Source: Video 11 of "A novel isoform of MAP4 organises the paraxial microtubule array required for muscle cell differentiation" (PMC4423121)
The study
The authors use mouse C2C12 myoblasts, a cell line that can be induced to differentiate into muscle cells, to study how microtubules are organised during differentiation. They test the roles of isoforms of the microtubule-associated protein MAP4, including one called oMAP4, and of motor proteins.

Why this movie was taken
It shows a live myoblast 48 h after induction of differentiation, treated with shRNA against oMAP4; a companion movie shows a control-shRNA cell. The cell expresses mEos2-Tubulin, a tubulin label that changes colour when illuminated at about 406 nm. Bar-shaped regions placed across the microtubule network were photoconverted to mark short microtubule segments. Mono-nucleated, elongated cells were chosen. There is one greyscale panel, presumably the converted signal (channel not stated); images were deconvolved. The printed clock runs from -4.20 s to 60.60 s, about 1.6 s per frame; negative times are presumably before photoconversion. Scale bar 10 µm.

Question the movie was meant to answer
What happens to the marked microtubule segments over about a minute in an oMAP4-depleted cell: do they move, and if so how and in which direction?

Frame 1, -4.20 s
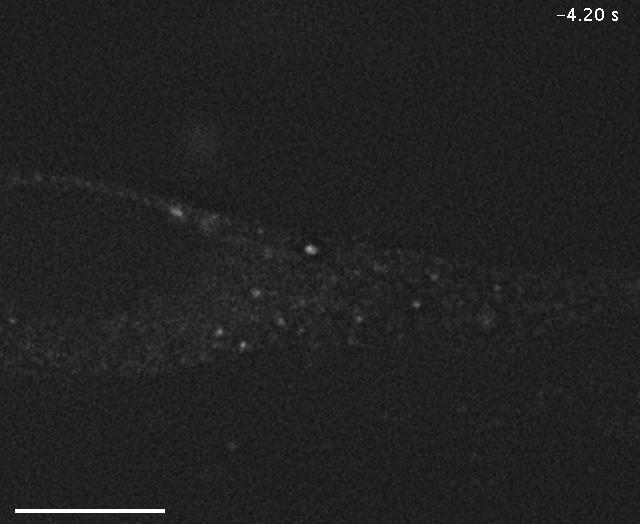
The differentiating myoblast has stretched into a spindle, and its microtubules should now run mostly along its long axis. As muscle cells differentiate, nucleation moves from the centrosome largely to the nuclear envelope, and microtubules become packed into paraxial bundles. In such bundles neighbours can point the same or opposite ways, so a motor that grips one microtubule while walking on another can slide them apart; kinesins and dynein both do this in other cells. MAPs such as MAP4 bind along the lattice and could resist sliding by cross-linking neighbours or by obstructing motors. With oMAP4 depleted, the experiment asks whether that restraint is lost. Because tubulin subunits stay fixed within the lattice, a converted segment that travels reports transport of the whole microtubule, whereas growth or shrinkage at the ends would not carry it along.

At this moment, before conversion, no microtubule segment is marked. The cell shows only a faint haze, which thins to a narrow rim around a dark region, probably the nucleus, and continues into the tapering extension. The scattered puncta are not filamentous; they are probably autofluorescent vesicles or lysosomes, or small clumps of already converted tubulin, so their movements should not be read as microtubule sliding.

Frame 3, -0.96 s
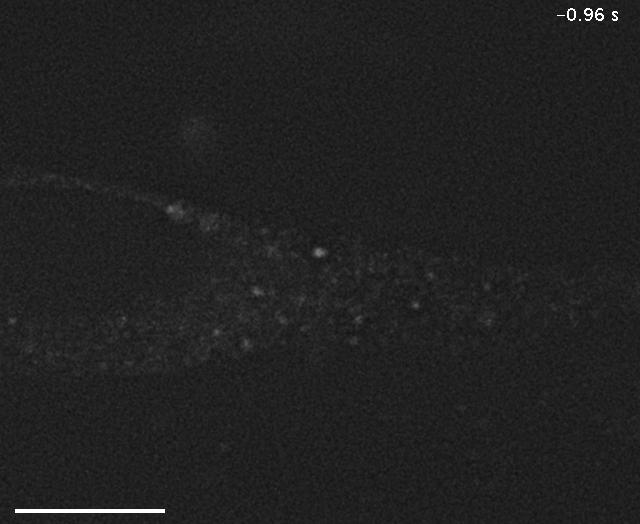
The microtubule network is still unmarked, so this interval gives no reading of sliding, but small cargoes are already shifting within the cell. The brightest punctum, at the cell margin just beyond the nuclear region, moves about 0.6 µm toward the tapering extension in 3.2 s, roughly 0.2 µm/s. A fainter one farther out seems to shift a similar distance back toward the nucleus, while most others stay within a fraction of a micrometre of where they were. The cell itself is therefore not drifting.

The moving puncta are probably vesicles or lysosomes carried along microtubules by kinesin or dynein, although two short steps cannot exclude random motion or being carried on a moving microtubule. Their behaviour sets a caution for what follows: small objects here can travel along the cell's axis before conversion, so sliding must be judged from converted filament segments. The diffuse tubulin haze shows no clear change, leaving a low, stable background for the marks.

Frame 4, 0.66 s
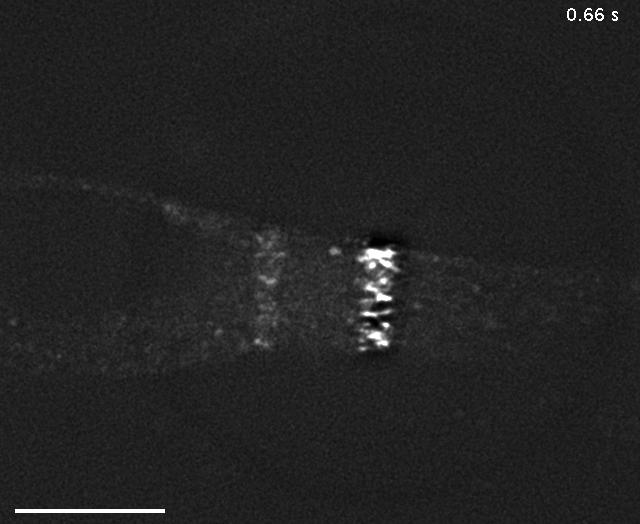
The myoblast's microtubules now carry their marks: conversion of mEos2-Tubulin has labelled two bands across the extension, about 7 µm apart, one near the nucleus and a much brighter one farther toward the tip. The brighter band, a little over 2 µm wide with ragged streaks reaching slightly farther, resolves into short streaks, most running roughly along the cell's axis and some tilted, as expected for a largely paraxial array with some crossing filaments or bundles. The fainter band probably received less conversion or contains fewer microtubules in focus. Dark gaps beside the bright streaks are probably deconvolution artefacts, so they need not be microtubule-free.

The ragged band edges set the starting positions; with a single marked frame, they do not yet show sliding.

Meanwhile, the bright marginal punctum moves another 1 µm or so tipward, at roughly 0.6 µm/s. Its repeated movement in one direction strengthens the case for a motor-carried vesicle, although transport on a sliding microtubule remains possible.

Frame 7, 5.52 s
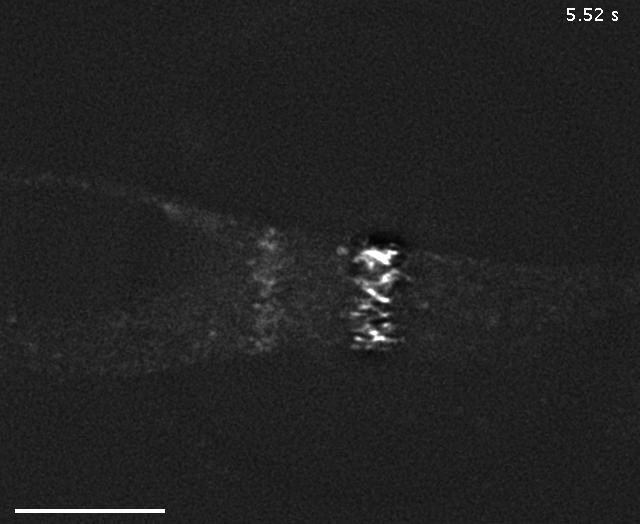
The first marked microtubules appear to be leaving the converted zone in both directions, as expected if motors are sliding them lengthwise. In the bright band, thin streaks now reach about 1 µm beyond the original tipward edge, and shorter ones extend roughly 0.5 µm toward the nucleus, giving about 0.1-0.2 µm/s. Free converted tubulin would spread as haze, and growth from existing ends would not carry a mark outward, so displaced filaments fit best. Changes in tilt or focus could still explain some of the rearrangement inside the band, where oblique streaks become clearer.

Most of the mark stays near its starting position, so the band is broadening without net drift. Opposite movements probably reflect mixed polarity or different motors, but the frames identify neither. The fainter band loses some distinct streaks, too dim to assign a direction.

The marginal punctum slows to about 0.1 µm/s, still tipward, consistent with intermittent vesicle transport.

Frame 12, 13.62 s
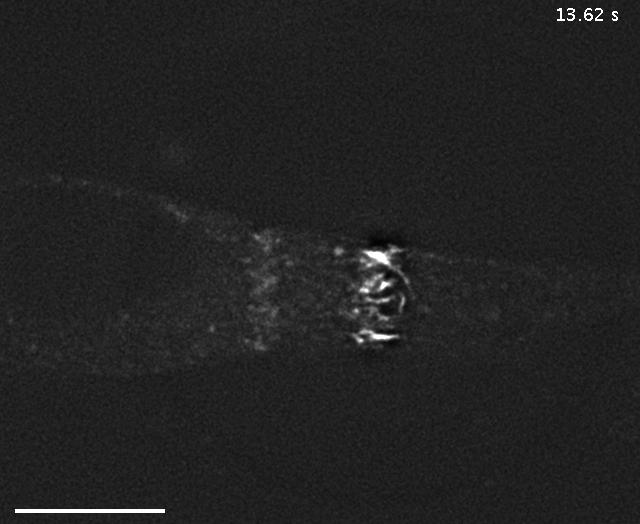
The myoblast's microtubules are now bending as well as shifting lengthwise, a sign that they are under force and not simply gliding along straight tracks. In the bright band, filaments change shape and tilt within seconds. A curved segment bows toward the tip, becoming by 13.62 s an arc about 3 µm long with a radius near 2 µm. Unloaded microtubules are far too stiff to curl this tightly thermally, so motors probably push or pull part of a filament while another part is held by a neighbour, or an end meets an obstacle. Separate filaments overlapping could mimic parts of the arc.

On the nuclear side, a thin streak protrudes roughly 0.5-1 µm, then fades. The tipward edge has hardly advanced, so the earlier 0.1-0.2 µm/s was not sustained. Several inner streaks vanish, through defocus, disassembly or departure. Both bands keep their places, arguing against bulk flow, and the marginal punctum has paused.

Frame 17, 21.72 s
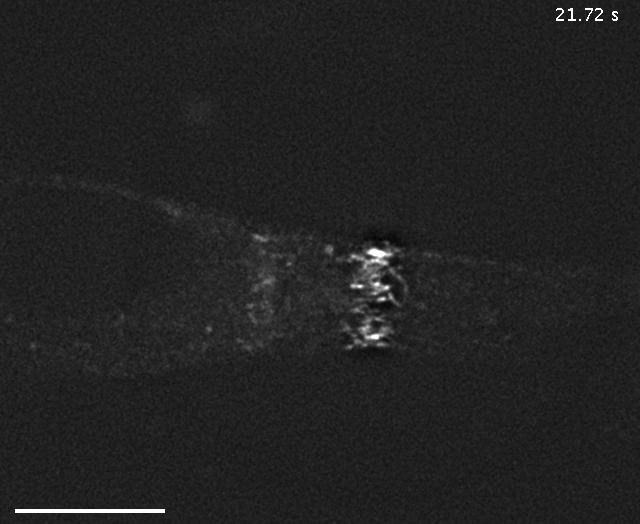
The marked microtubules keep bending, releasing and shifting lengthwise, so the forces on them fluctuate. The tipward arc first breaks into steep, straighter pieces, then forms oblique strands, and by 21.72 s a narrow bowed outline. The earlier single-arc reading, with its tight radius, is therefore less secure, because separate filaments may have overlapped. Even so, this reshaping fits motors loading filaments held or blocked elsewhere, with some slack released, although tilting through focus could contribute.

On the nuclear side, thin axial streaks now reach roughly 0.5 µm farther, while the tipward edge makes no advance. About 0.2 µm of this belongs to a small shift shared by other structures, leaving only modest sliding toward the nucleus. Most of the mark remains in place, so any transport involves individual filaments.

The marginal punctum reverses, travelling about 0.6 µm nucleusward, again including that shared shift. Reversal favours a vesicle with opposing motors, though a moving microtubule could also carry it.

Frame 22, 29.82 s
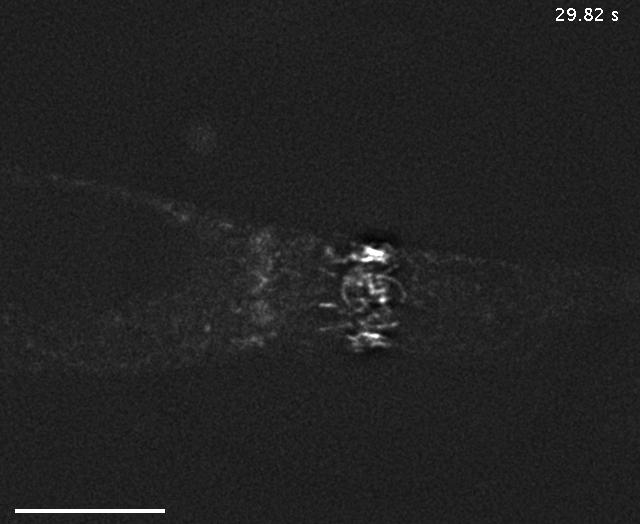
The oMAP4-depleted myoblast now gives its clearest sign that individual microtubules slide while their neighbours stay put. A marked segment roughly 1 µm long emerges from the fainter band along the cell margin at about 23-25 s and travels some 2 µm toward the nucleus by 29.82 s, averaging about 0.3 µm/s and briefly reaching nearly 0.5, compatible with motor transport. It can be followed step by step while the rest of its band hardly moves. Its elongated shape and its origin in the band favour a microtubule over a vesicle.

Beside the bright band, another segment about 1 µm long is first seen at 23.34 s, about 1 µm clear of the band's nuclear side, with no trace 1.6 s earlier, so it may have come into focus and not slid out. It holds position for about 5 s, then slips back about 0.5 µm tipward in one step, as changing or opposing motor forces could make it do. A thin streak near the opposite margin extends 1.5-2 µm nucleusward.

In mid-band, the tipward arc persists and a second bows toward the nucleus, each with a radius near 1.5 µm. Their persistence strengthens the buckling reading, suggesting filaments pushed while held elsewhere, although overlap remains possible. Most of both bands stays in place, so bulk flow is unlikely.

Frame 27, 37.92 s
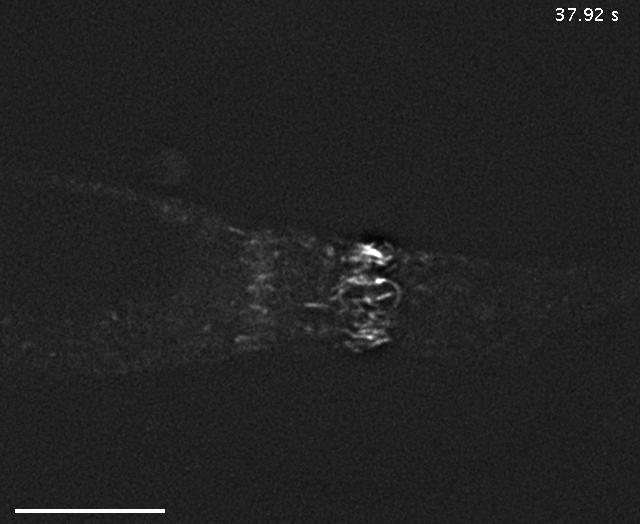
The exposed microtubule on the bright band's nuclear side now slides toward the nucleus, in bursts. Its leading end gains little through 33.06 s, advances about 0.5 µm in the next 1.6 s (roughly 0.3 µm/s), then creeps on, for a net gain of roughly 0.9 µm. This unsteady pace fits motors engaging, stalling and letting go.

At 34.68-36.30 s the segment seems to run through an S-shaped curve into the bright band, so it may be the leading part of a longer bent filament. The gap would then have been an out-of-focus stretch, and the segment's earlier sudden appearance a change of focus or tilt. By 37.92 s the link has mostly faded again.

The segment that left the fainter band slows, creeping about 0.5 µm farther nucleusward by 36.30 s. At 37.92 s a thin streak lies about 1 µm nearer that band, either the same microtubule pulled back or another one.

The tipward arc persists, pulling back only about 0.3 µm, while mid-band filaments rearrange into an elongated loop, consistent with continuing compression, although overlap could mimic it. The streak near the opposite margin fades, through retraction, defocus or disassembly. Both bands hold position to within about 0.2 µm, so sliding still involves individual filaments.

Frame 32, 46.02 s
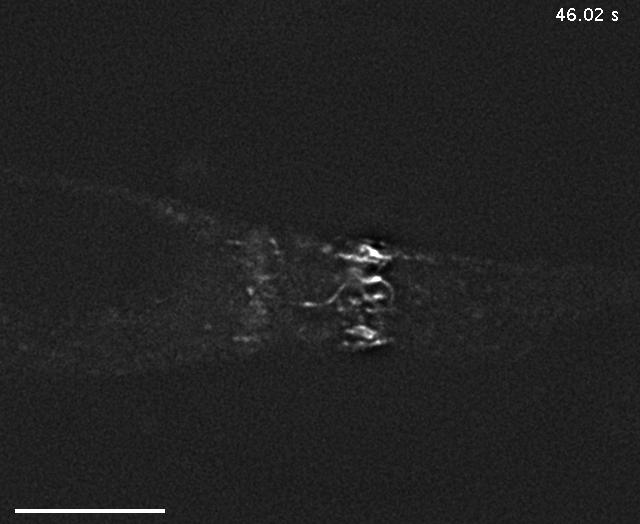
The exposed microtubule's leading end stalls while the marked filaments behind it change shape, so its bursts of nucleusward sliding have paused. The segment holds position to within about 0.3 µm, apart from a faint tip that flickers ahead at 39.54 s. In that same frame a faint, nearly straight line trails from the segment to the bright band, well below the S-curve; at 44.40 s the S-curve is visible but ends beside the segment without touching it. By 46.02 s the S-shaped link again looks continuous, running into the band about 3 µm from the tip. The segment is therefore probably attached to something longer in the band, but whether that is the S-shaped filament or a straighter one passing below focus remains open.

The nucleusward side of the mid-band loop breaks up at about 42-43 s into smaller curves and an oblique strand, and the S-curve then appears. The tipward arc survives but draws back about 0.4 µm. Motors were probably pushing or pulling on partly anchored filaments, releasing stored slack.

Marginal filaments rearrange but both bands stay in place, so the forces still act on individual microtubules.

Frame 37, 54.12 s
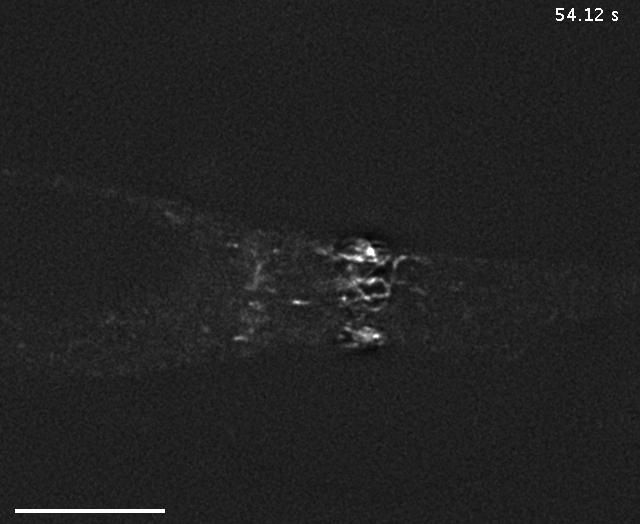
The nucleusward microtubule slides again while a newly exposed filament stands out on the tip side of the bright band. The nucleusward segment gains roughly 0.7 µm, nearly all by 50.88 s (about 0.15 µm/s), then stalls. Its S-shaped link fades by 49.26 s, through defocus or straightening, leaving the segment isolated again.

On the tipward side, the long-lived arc gives way at about 49 s to an oblique strand. By 50.88 s a hooked filament lies outside the band, turning along the cell margin, with its bright part ending about 1.4 µm beyond the edge. It makes no further advance through 54.12 s. Motors probably drove out a filament that had been held under bending load, and the margin may have turned it lengthwise. The arc might have supplied it, but a different filament entering focus cannot be excluded. A fainter line continues another micrometre or so along the margin; similar signal already lay there before the hook appeared, so it does not measure how far the hook moved.

Mid-band filaments reform into closed-looking loops, perhaps overlapping curves, so compression probably persists. Both bands remain in place over this interval, which again argues against bulk flow.

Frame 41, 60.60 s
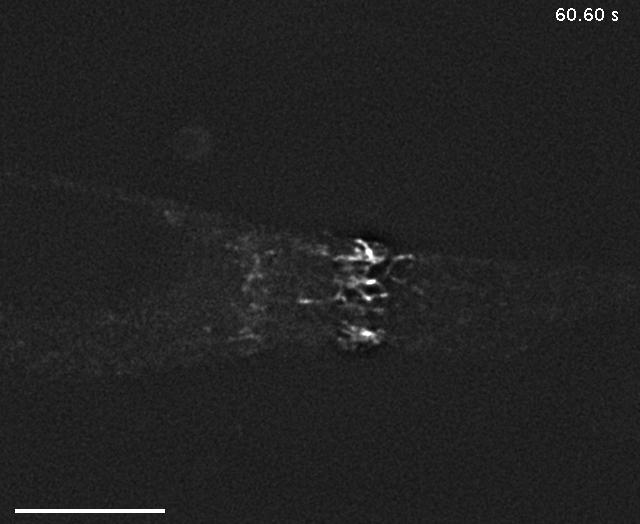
The nucleusward microtubule has reversed: its exposed segment slips back toward the bright band by about 0.5 µm, mostly after 55.74 s (roughly 0.1 µm/s), while the band does not follow. By 60.60 s a thin, nearly straight link joins it to the band. An opposing motor could be pulling it back, or a released filament could be recoiling.

On the tipward side, the hooked microtubule lurches outward and then recoils: by 57.36 s its bright end is nearly 1 µm farther toward the tip and curls into an arch with a radius near 1 µm, and by 60.60 s it has drawn back about 0.7 µm and partly straightened. It was probably pushed from behind against a block ahead, then released; a second, lower strand may complete the curve by overlap. Mid-band loops break into short strands.

Over the whole minute, marked microtubules have slid, paused, reversed and bent one by one. Both bands have also crept roughly 0.5-0.7 µm toward the nucleus, too slowly to explain the larger or tipward displacements. That fits weakly restrained filaments under competing motor forces, but linking it to oMAP4 loss requires the control cell.

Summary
Differentiating myoblasts pack microtubules along their long axis, where motors gripping neighbours could slide them and MAPs could restrain them. mEos2-Tubulin conversion, visible by 0.66 s, marks lattice segments that move only if the filament moves. By 5.52 s, streaks protrude slightly on both sides of the bright band. From about 12-14 s filaments bend, and a tipward arc recurs or persists until about 49 s. From about 23 s a short segment leaves the fainter band along the cell margin and travels about 2 µm toward the nucleus by 29.82 s. At 23.34 s another segment becomes exposed on the nuclear side of the bright band, possibly by entering focus; it slips back, advances in bursts between 33 and 51 s, then slips back again after 55.74 s. A hooked filament stands out tipward from about 50 s, lurches outward at 57 s and recoils.

Both bands also crept roughly 0.5-0.7 µm nucleusward over the minute, nearly keeping their spacing, through slow cell movement or drift. The larger displacements exceed this. Weakly restrained filaments under competing motor forces probably explain the rest.

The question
Yes, some marked segments move, mainly along the cell's axis and in both directions, while most remain within the bands. The strongest nucleusward case is the segment leaving the fainter band (0.3 µm/s on average, nearly 0.5 at its fastest); the exposed segment beside the bright band advances in total by about 1.8 µm from 29.82 to 50.88 s. Tipward movement is weaker: backward slips of about 0.5 µm and a hook that gains nearly 1 µm and loses most of it. Movement is intermittent, reverses and is accompanied by bending. Speed and direction are only partly answered, because filaments overlap and leave focus.

In the companion control cell the bright band keeps its fine pattern far better: after 16 s its pattern still correlates at about 0.8, against about 0.5 here. The control shows no comparable large arcs, although one streak does extend about 2 µm from its band in the last 20 s. This fits greater microtubule mobility without oMAP4, but one cell each, with different brightness and shape, cannot prove it. The motors are not identified.

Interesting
1. Microtubules bend to radii of about 1-2 µm, and an arc persists (29.82, 46.02 s). They may buckle between a motor and an anchor. I am fairly confident of the bending, less so of compression, since overlap can mimic arcs. Sparse labelling with fast volumetric imaging, plus kinesin-1 or dynein depletion, would test it.

2. Neighbours behave differently: a few filaments travel, both in mid-cell and along the margin, while most marks beside them stay. A stable or cross-linked subset may resist motors. Confidence is moderate, because dense signal could hide sliding. Tracking single marks, then staining the same cell for detyrosinated tubulin and cross-linkers, would test it.

3. The marginal punctum runs tipward before about 5 s, later reverses and then makes little progress. It may be a vesicle with opposing motors, perhaps sharing motors with the sliding filaments. Confidence is low, as its identity is unknown. Lysosome or endosome markers imaged with converted tubulin, with acute motor inhibition, would test this.

